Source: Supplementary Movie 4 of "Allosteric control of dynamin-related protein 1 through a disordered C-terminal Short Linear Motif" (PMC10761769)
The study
Drp1 is a GTPase that works in mitochondrial and peroxisomal division. The authors study the last six residues of Drp1, a disordered stretch they call the CT-SLiM, by deleting residues from it or adding non-native residues to it, and compare the variants with wild-type Drp1 on purified components and in cells.

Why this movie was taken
It is part of a cell-free test of how each variant acts on membranes. A lipid nanotube is suspended in buffer between micropillars in a microfluidic chamber. Its membrane (PC, PE, cardiolipin) contains 0.5 mol% of the fluorescent lipid RhPE, shown in greyscale; brightness per unit length reflects the amount of membrane, and so the tube radius. CT+ Drp1 (the C-terminally extended variant) is added at 0.5 µM with 1 mM GTP; no fluorescent label on the protein is described. Single panel, fluorescence microscopy, background subtracted. The printed clock runs from 0.0 to 34.3 s (344 frames, about 0.1 s apart). Scale bar 4 µm. The moment the protein arrives is not stated.

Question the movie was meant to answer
What, if anything, happens to the nanotube membrane over time with CT+ Drp1 and GTP, and where along the tube?

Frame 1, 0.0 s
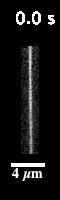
The system is a minimal stand-in for an organelle neck: a lipid bilayer drawn into a free-standing tube, which Drp1 can wrap. Its cardiolipin is a mitochondrial anionic lipid that is known from other work to bind Drp1 and stimulate its GTPase. In the accepted scheme, Drp1 assembles from dimers and other small oligomers into helical collars on curved membrane, and GTP hydrolysis drives conformational changes that tighten the collar and also promote its disassembly. Whether constriction by Drp1 alone proceeds to scission depends on tube radius, lipid composition and membrane tension. Here CT+ Drp1 carries extra residues on its disordered C-terminal tail, so the test is whether that altered tail changes assembly or constriction. Only the lipid is seen, so Drp1 has to be inferred: a collar squeezing the tube should leave a local dip in RhPE signal, and a cut should leave a gap with retracting ends.

At 0.0 s the membrane is one continuous, straight tube across roughly 13 µm, held taut, with RhPE fairly even along it. The fine graininess is no larger than expected from noise, so no constriction, bulge or break is evident. Protein may not have arrived, or may be bound without yet deforming the bilayer; this frame cannot distinguish these.

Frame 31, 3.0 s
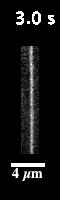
The nanotube stays intact and roughly uniform over these three seconds, with no sign that CT+ Drp1 has remodelled it yet. RhPE runs unbroken along the whole visible length. The small bright and dim grains change position from moment to moment instead of persisting at one site, so they are noise, not collars. A Drp1 scaffold narrowing the bilayer should hold a dip in one place, and probably widen it as subunits add on.

The tube also remains straight apart from a very slight sideways shift, which thermal motion or drift would explain, so it is still under tension and anchored beyond both ends of the view. The quiet fits protein that has not arrived, or a nucleation lag in which small Drp1 oligomers bind cardiolipin but are too few or too short to squeeze the tube detectably. Lipid signal alone cannot separate these, and three seconds is too brief to call the variant inactive.

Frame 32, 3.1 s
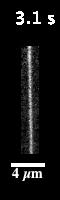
The membrane has swung sideways within about 0.1 s without breaking. One end of the visible stretch moved roughly 0.2 µm and the other less than half of that, so the tube now lies slightly tilted but still nearly straight. Rigid stage drift would move every point equally, so drift alone does not explain this step. The tube was probably deflected by thermal undulation or by flow in the chamber, with the visible stretch part of a longer bend, or a support beyond the view may have shifted. A sudden tension change from a cut outside the view is possible, but nothing here shows one.

RhPE stays continuous, and the brightest grain at 3.0 s is gone at 3.1 s, which fits noise. No dip holds its place, so CT+ Drp1 has not visibly constricted the bilayer. If flow moved the tube, it could be bringing protein, but that is a guess. One step cannot show whether the new position will last.

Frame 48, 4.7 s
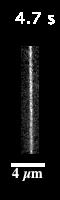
The nanotube is still intact and unconstricted, and its tilt proves reversible. The end that swung furthest at 3.1 s has mostly moved back within about 0.3 s, leans again by a smaller amount over the next second, and by 4.7 s the tube is nearly straight. The other end hardly moves. A fluctuating deflection of roughly 0.1 µm fits a taut, flexible membrane jostled by thermal motion or weak flow, with tension pulling it straight again. A permanent shift of a support, or a cut outside the view, which I raised earlier, now looks less likely.

RhPE remains continuous, and its bright and dim grains still do not persist at fixed sites. CT+ Drp1 has therefore produced no detectable collar-like narrowing by 4.7 s. Drp1 may be absent, still nucleating, or bound without squeezing the bilayer, and lipid signal cannot tell these apart.

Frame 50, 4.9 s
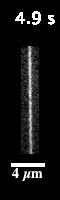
The nanotube has been deflected sideways again but stays unbroken, so this is still a taut membrane being jostled, with no clear sign of Drp1 action. Most of the movement comes in the last 0.1 s. The end that swung before shifts by roughly 0.1 µm and the other by about half that, restoring a slight tilt. This recurrence supports reversible deflection by thermal motion or weak flow, although a small shared displacement from drift could contribute.

RhPE stays continuous, with no gap or retracting ends. A slightly dim spot near the middle of the tube appears in about the same place at 4.8 and 4.9 s, but it is no deeper than the surrounding grain and two time points are too few to call it a collar. If CT+ Drp1 were nucleating there, the dip should persist, deepen or lengthen, and move sideways with the tube.

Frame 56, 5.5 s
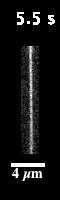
The nanotube is still an intact, taut bilayer, and its small sideways motion has again reversed. The end that leaned at 4.9 s has moved back by about 0.1 µm, with a brief renewed lean around 5.3 s. The middle moves with it and the other end by roughly half as much. This back-and-forth within tenths of a second suits a tensed membrane jostled by thermal motion or weak flow better than steady drift.

The faint dim spot near mid-tube at 4.8 and 4.9 s comes and goes from moment to moment, but averaged over these 0.7 s RhPE there is still about 13% below its flanks. That is hardly more than the largest chance dips seen at the start, so it is undecided between noise and a nascent CT+ Drp1 collar. No other stretch is narrowed, and there is no bulge or gap. Protein that has not arrived, or sparse oligomers bound without squeezing the bilayer, would look much the same.

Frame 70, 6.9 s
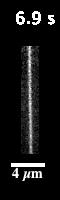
The nanotube remains a continuous, taut bilayer, but its middle now gives a first weak hint of local narrowing. Averaged over these 1.3 s, RhPE at mid-tube is about 14% below its flanks, at nearly the same place as the faint spot noted before. No single moment shows it clearly, because the grain is as large as the dip, and the largest chance dips of the opening seconds are only slightly smaller. If it is real, a short CT+ Drp1 assembly could be starting to squeeze the membrane there, since a collar should keep a dip at one site while noise should not.

The tube wavers sideways and ends about 0.1 µm from its position at 5.5 s, with both ends displaced in the same direction and the tube still slightly tilted. This shared shift suggests weak flow or slow drift on top of the thermal jostling, rather than the protein bending the membrane. The rest of the tube shows no stable dip.

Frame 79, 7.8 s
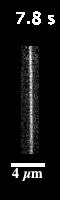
The nanotube is still a continuous, taut bilayer at 7.8 s, and the weak narrowing at its middle persists. Averaged over this second RhPE there is about 16% below its flanks, at the same site as in the previous interval. Taken together, the two seconds give a dip of about 15% where chance dips in the opening seconds reach about 10%, so a small CT+ Drp1 assembly at mid-tube is now plausible, although still faint. A small bright grain near the more mobile end at 7.0 and 7.2 s is gone by 7.4 s and gives no support for displaced membrane piling up.

That end again moves back and forth by roughly 0.1 µm, while the other moves less, so the tilt eases and returns several times. A slight kink near the mobile end at 7.4 s has straightened within about 0.1 s. The repeated reversals favour thermal jostling or weak fluctuating flow over the steady drift considered at 6.9 s.

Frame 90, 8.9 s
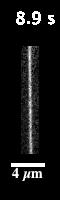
CT+ Drp1 has probably begun to narrow the nanotube at its middle, although the change is too small to see at any one moment. Averaged over 7.9–8.9 s, mid-tube RhPE lies about 22% below its flanks, deeper than in the preceding seconds and well beyond the chance dips of the opening seconds (up to about 13%). A dip that stays at one site and deepens over several seconds is what a short scaffold squeezing the bilayer should give. Because the dip is blurred by the optics, the real narrowing could be stronger but very short. The protein itself is unseen.

Elsewhere brighter and dimmer stretches trade places within a few tenths of a second, including near the more mobile end, and fit noise. That end keeps moving by somewhat less than 0.1 µm to either side, with the other end moving less, so the tube is still jostled under tension and remains uncut.

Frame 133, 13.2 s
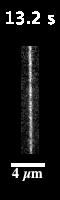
CT+ Drp1 is probably narrowing the nanotube at its middle and has begun to do so at further sites, while the tube stays continuous. Over these four seconds mid-tube RhPE averages nearly 30% below its flanks and holds its place. Two shallower dips, each about 15% deep, appear roughly 2 and 3.6 µm from it toward the mobile end. All three exceed chance, but single moments still look nearly even because the grain is as large as the dips. Separate dips arising one after another fit short scaffolds nucleating independently, although a membrane instability could also space them.

A small bright speck touches the side of the tube near the mobile end at 10.3 s and has gone by 11.0 s. It may be noise or a passing lipid particle. A dim patch near the opposite end at 13.2 s is seen only once. Total RhPE in view has not fallen, so membrane is being redistributed rather than lost. The sideways motion is the same gentle jostling as before.

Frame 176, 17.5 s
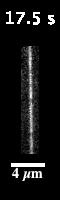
CT+ Drp1 is now probably constricting the nanotube at several separate sites, deepening the narrowing that began at its middle. The mid-tube dip averages about 40% below its flanks over these four seconds, and single moments such as 13.9, 16.8 and 17.5 s begin to show it. The dips about 2 and 3.6 µm from it toward the mobile end have deepened to about 25%. A new, shallower one appears in the opposite half, roughly 2.6 µm from that end. The dim patch near the opposite end at 13.2 s did not persist, which fits noise.

The dips deepen gradually over seconds rather than in one step. That suits scaffolds adding subunits or tightening with GTP, which the lipid signal cannot separate. Their apparent flicker from moment to moment is no larger than the grain and does not show assembly and disassembly. All shift slowly together away from the mobile end, by about 0.1–0.2 µm, so the tube or the view is probably sliding along its axis. The tube keeps only a slight tilt, with no slack or retracting end.

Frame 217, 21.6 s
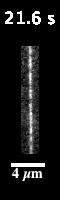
CT+ Drp1 probably now holds the nanotube constricted at five sites, and the narrowing is deep enough to see directly. RhPE at the mid-tube dip averages more than half below its flanks. The sites about 2 and 3.6 µm from it are down by about 40%. Shallower dips, about 20–30% deep, lie about 1 µm from the mobile (near) end and about 2.3 µm from the opposite end. A sixth, just beyond mid-tube, is only suggested. The protein is unseen, but dips that persist and deepen for many seconds fit collars squeezing the bilayer better than noise or a static defect, since the tube began even.

The displaced membrane has not left. Total RhPE in view is unchanged within a few per cent, and the segments between the near-half dips are about 10–20% brighter than at the start, so lipid pushed out of the narrowed stretches probably collects beside them. The brief bright spot at 19.6 s is not needed for this reading. The narrowed sites stay aligned without retracting, so the tube appears uncut.

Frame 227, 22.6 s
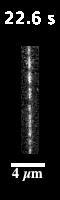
CT+ Drp1 probably keeps the nanotube constricted at the same separate sites, now deeper. RhPE at mid-tube and about 2 and 3.6 µm from it averages some 50–60% below its flanks, and the site about 1 µm from the near end persists. The membrane between these dips is correspondingly wider: the near-half segments are about 15–25% brighter than at the start while total RhPE is unchanged. The tube is therefore beading, with lipid moved from necks into the stretches between them. Independent short scaffolds would give this pattern, and a membrane instability could contribute to the spacing. Signal remains in the necks on average, so the tube is probably still continuous.

Between 22.5 and 22.6 s the whole tube steps sideways by about 0.1 µm. At the same time the dips in the opposite half shift by 0.3–0.4 µm along the tube away from the near end, while those in the near half hardly move. An anchor slipping or the tube being stretched could do this, but a jump in the recording is also possible. A dip just beyond mid-tube stands out more at 22.6 s, so the opposite half no longer looks even.

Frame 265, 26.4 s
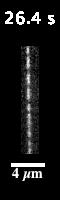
CT+ Drp1 is probably now constricting both halves of the nanotube. The near-half sites persist, with mid-tube and the site 3.6 µm from it about 60–65% below their flanks. In the opposite half three dips are established: one about 1.3 µm beyond mid-tube (40% deep on average), one about 3 µm from that half's end (about 30%), and the one about 1.9 µm from that end (over 40%). The first and last strengthen markedly from 22.7–23 s onward. These sites lie closer together than the near-half ones, and the spacings are not equal, which fits independent nucleation somewhat better than an instability with one wavelength.

The dips move by only about 0.1 µm along the tube. Those at mid-tube and 2–3.6 µm from it now span about 0.6–0.7 µm at half depth, against roughly 0.4–0.6 µm a few seconds earlier, so these scaffolds are probably lengthening slowly. Segments between the dips are about 20–35% brighter than at the start, with total RhPE unchanged. That is membrane displaced into the wider stretches. The tube sways about 0.1 µm at one end with its segments aligned, so it probably remains uncut.

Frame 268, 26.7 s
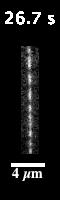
CT+ Drp1 probably still holds the nanotube narrowed at the same set of separate sites, with no new site and no cut in these 0.3 s. The RhPE dip about 3.6 µm from mid-tube is among the clearest: it is partly filled at 26.6 s, then deep again at 26.7 s without moving along the tube. The site about 2 µm from mid-tube, shallow at 26.4 s, is clear again by 26.7 s, so the constriction there was probably not lost. The dip about 2 µm from the opposite end is as deep as those of the near half, the one about 3 µm from that end is clear at 26.6 s, and the site just beyond mid-tube is shallower at 26.7 s.

These depth changes are close to frame-to-frame noise, so they cannot establish GTP-driven tightening or subunit turnover. The whole tube shifts sideways by roughly 0.1 µm, and its bright segments move together in line. That fits narrowed but still connected membrane under tension, although drift could also move them together.

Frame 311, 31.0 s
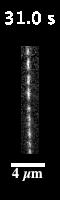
CT+ Drp1 is probably holding the nanotube in a constricted but uncut state, and its scaffolds seem to be lengthening while their depth levels off. The RhPE dips at mid-tube and about 2 and 3.6 µm from it recur throughout these four seconds. On average about 40–50% of the starting signal remains at their deepest points, little changed since about 23 s. The mid-tube dip, however, has widened at half depth from about 0.65 to 0.85 µm. A steady depth with growing length fits a coat of roughly set radius that adds subunits. Optical blur means the real narrowing may be stronger. The remaining signal suggests a thin membrane tube still runs through each neck.

The site about 1 µm from the near end is now well established, averaging nearly half below its flanks. Its filling at 27.4 s and 30.3 s is within noise. The opposite half keeps its three main dips, about 35–45% deep on average. Segments between dips are about 20–40% brighter than at the start and total RhPE has fallen by only about 2%, so the displaced membrane is still in view.

All sites have crept about 0.1 µm further from the near end in step, so the tube or view is probably sliding rather than single collars walking. One end sways with the segments aligned.

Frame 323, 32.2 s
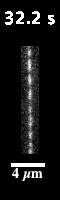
CT+ Drp1 is probably still holding the same stretches of nanotube narrowed without cutting them. Dips in RhPE at mid-tube and about 2 and 3.6 µm away persist, and the wider membrane between them remains as segments roughly 1 µm long. The site about 1 µm from the near end is dim through most of the interval, and the opposite half keeps its dips, including a deep one about 1.8 µm from its end.

On average the dip 3.6 µm from mid-tube keeps about half of its starting signal, so a thin tube probably still connects its sides. Further evidence for connection comes after 32.0 s, when the near end swings about 0.2 µm within 0.2 s and the segments move in line, without recoil or retraction. The near end now jitters sideways about twice as much as before the dips formed, while the opposite end is little changed. The near half may be under less tension or more flexible at its necks, or its support may be loosening. The movie does not separate these.

The mid-tube dip looks longer at 32.2 s because the short segment beyond it has dimmed, but one moment cannot add to the slow lengthening already seen.

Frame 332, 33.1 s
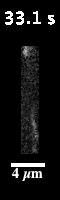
CT+ Drp1 has probably cut the nanotube: the narrowed membrane that stayed aligned through 32.9 s loses its tension by 33.0 s and comes apart by 33.1 s. At 32.9 s the constricted sites and the segments between them are still in place. At 33.0 s the tube bends, its near-end half dims, and nearly all the dips, including mid-tube, fill in. Relaxing or sliding membrane smeared within the exposure would do that. The site about 3.6 µm from mid-tube does not fill and is the darkest point of the tube, while total RhPE is still nearly 90%. By 33.1 s less than a quarter of the RhPE remains and roughly 6 µm of tube has no detectable signal. A stub at the near end and a faint remnant in the opposite half are each displaced about 0.5 µm sideways, in opposite directions. Loose pieces of a severed, formerly taut tube would do this.

The cut therefore probably lies at or near the 3.6 µm site, but motion blur prevents exact placement, and the dark stretch is not the cut's length. In other reconstitutions Drp1 constricts further on GTP before severing and often cuts at the edge of its scaffold [PMC6286342], which this lipid signal cannot resolve. Rupture under tension, or a break outside the view, remains possible.

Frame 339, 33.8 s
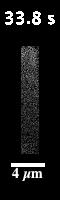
The nanotube has almost certainly been severed and its pieces are leaving the view, which strengthens the scission reading at 33.1 s. The remnant in the opposite half is gone by 33.2 s. The near-end stub shrinks to a small RhPE spot at the very edge at 33.3 s, is barely there at 33.4 s and is no longer distinct by 33.6 s. Loss from both halves without re-formation fits cut ends pulled by membrane tension toward anchors beyond the view, although some membrane may have swung out of focus.

A diffuse glow near the near end lies on one side at 33.7 s and on the other at 33.8 s. It is probably a loose, out-of-focus piece of membrane still moving, but it barely exceeds the grain, which itself looks stronger from 33.5 s, possibly from display scaling.

The dips at several sites, some deepening for over twenty seconds beforehand, make CT+ Drp1 constriction the likely cause. The site 3.6 µm from mid-tube is the best candidate for the break, and whether tension helped rupture it remains unresolved.

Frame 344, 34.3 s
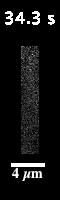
The severed nanotube does not re-form, so the loss of membrane from this stretch persists to the end of the movie. No continuous RhPE line or stub is distinguishable from the grain between 33.8 and 34.3 s. The faint glow at the near end fades by 33.9 s, a weaker brightening lies on the opposite side at 34.0 s, and neither is distinct by 34.3 s. That could be a loose, out-of-focus piece of membrane swinging away, but it is hardly above noise.

Loss from the whole view for about a second fits cut ends withdrawn toward their anchors better than a brief excursion out of focus. Taken together, CT+ Drp1 with GTP probably began to narrow the middle of the tube by about 8 s and added sites one after another until about 23 s. It held and slowly lengthened them for another ten seconds, moving lipid into the segments between, and then severed the tube within about 0.2 s. The protein itself is unseen, the exact cut site is unresolved, and one tube cannot show how this variant compares with wild type.

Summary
Drp1 is known to assemble on curved, cardiolipin-containing membrane as helical collars and to use GTP hydrolysis to constrict it. Here only the lipid is visible, so collars are inferred from local RhPE loss. For the first few seconds the nanotube was a continuous, even, taut bilayer, swaying by about 0.1–0.2 µm. A dip at mid-tube, hidden in single moments by the grain, emerged between about 5 and 8 s and was about 22% deep by 8.9 s. Dips about 2 and 3.6 µm from it followed at 9–13 s, and one in the opposite half at 13–17 s. By 23 s both halves carried several dips. The deepest kept about 40–50% of the starting signal and then widened slowly, to about 0.85 µm at mid-tube, rather than deepening. Segments between dips brightened by about 20–40%, while total RhPE stayed within about 2%. At 22.6 s the tube stepped about 0.1 µm sideways, for an unknown reason. It was still connected at 32.9 s, bent and dimmed at 33.0 s, lay in displaced remnants at 33.1 s, and had left the view by 33.6 s. Scission is the best reading.

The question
With CT+ Drp1 and GTP, the nanotube narrowed progressively at several discrete sites in both halves, first at mid-tube, then was lost, most likely by severing. The even tube at 0.0 s, the mid-tube dip at 17.5 s, the separate dips at 26.7 s and the absent tube at 34.3 s show the sequence; 32.9–33.1 s brackets the break. The site 3.6 µm from mid-tube, the only one still dark as the tube gave way, is the best candidate for the cut. In the study's wild-type movie a tube also beads but stays uncut for about 390 s, and in the two deletion-variant movies tubes showing fewer dips are lost within about 40 s. Starting tube radius affects Drp1 scission in other work [PMC6286342], so single tubes cannot establish a variant effect. Without visible protein, or a no-protein or no-GTP control, cause also remains unproven here.

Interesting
First, the dips reached a steady depth about ten seconds before the tube failed within about 0.2 s. Narrowing and scission may be separable steps, with cutting awaiting a rare event or sufficient tension. The near end also swayed about twice as much in the last seconds, perhaps from falling tension or softer necks. Confidence is moderate, from one tube. Many tubes could be timed with GTP, GDP or a non-hydrolysable analogue at measured tension.

Second, the dips kept their order and, apart from the step at 22.6 s, nearly their spacing. They crept together by about 0.5 µm along the tube while the main ones lengthened. Short scaffolds may nucleate independently and add subunits as the tube slides, although a membrane instability could also space them. Confidence is moderate for the lengthening, low for the mechanism. Labelled Drp1 and a protein concentration series would test whether site number and length follow nucleation and growth.

Third, lipid lost from the dips reappeared in the segments between them, with little net loss from view. This favours real displacement of membrane over quenching of RhPE, and suggests that the collars hinder its drainage toward the supports. Confidence is moderate. A second lipid dye and electron microscopy of tube radius could test it.

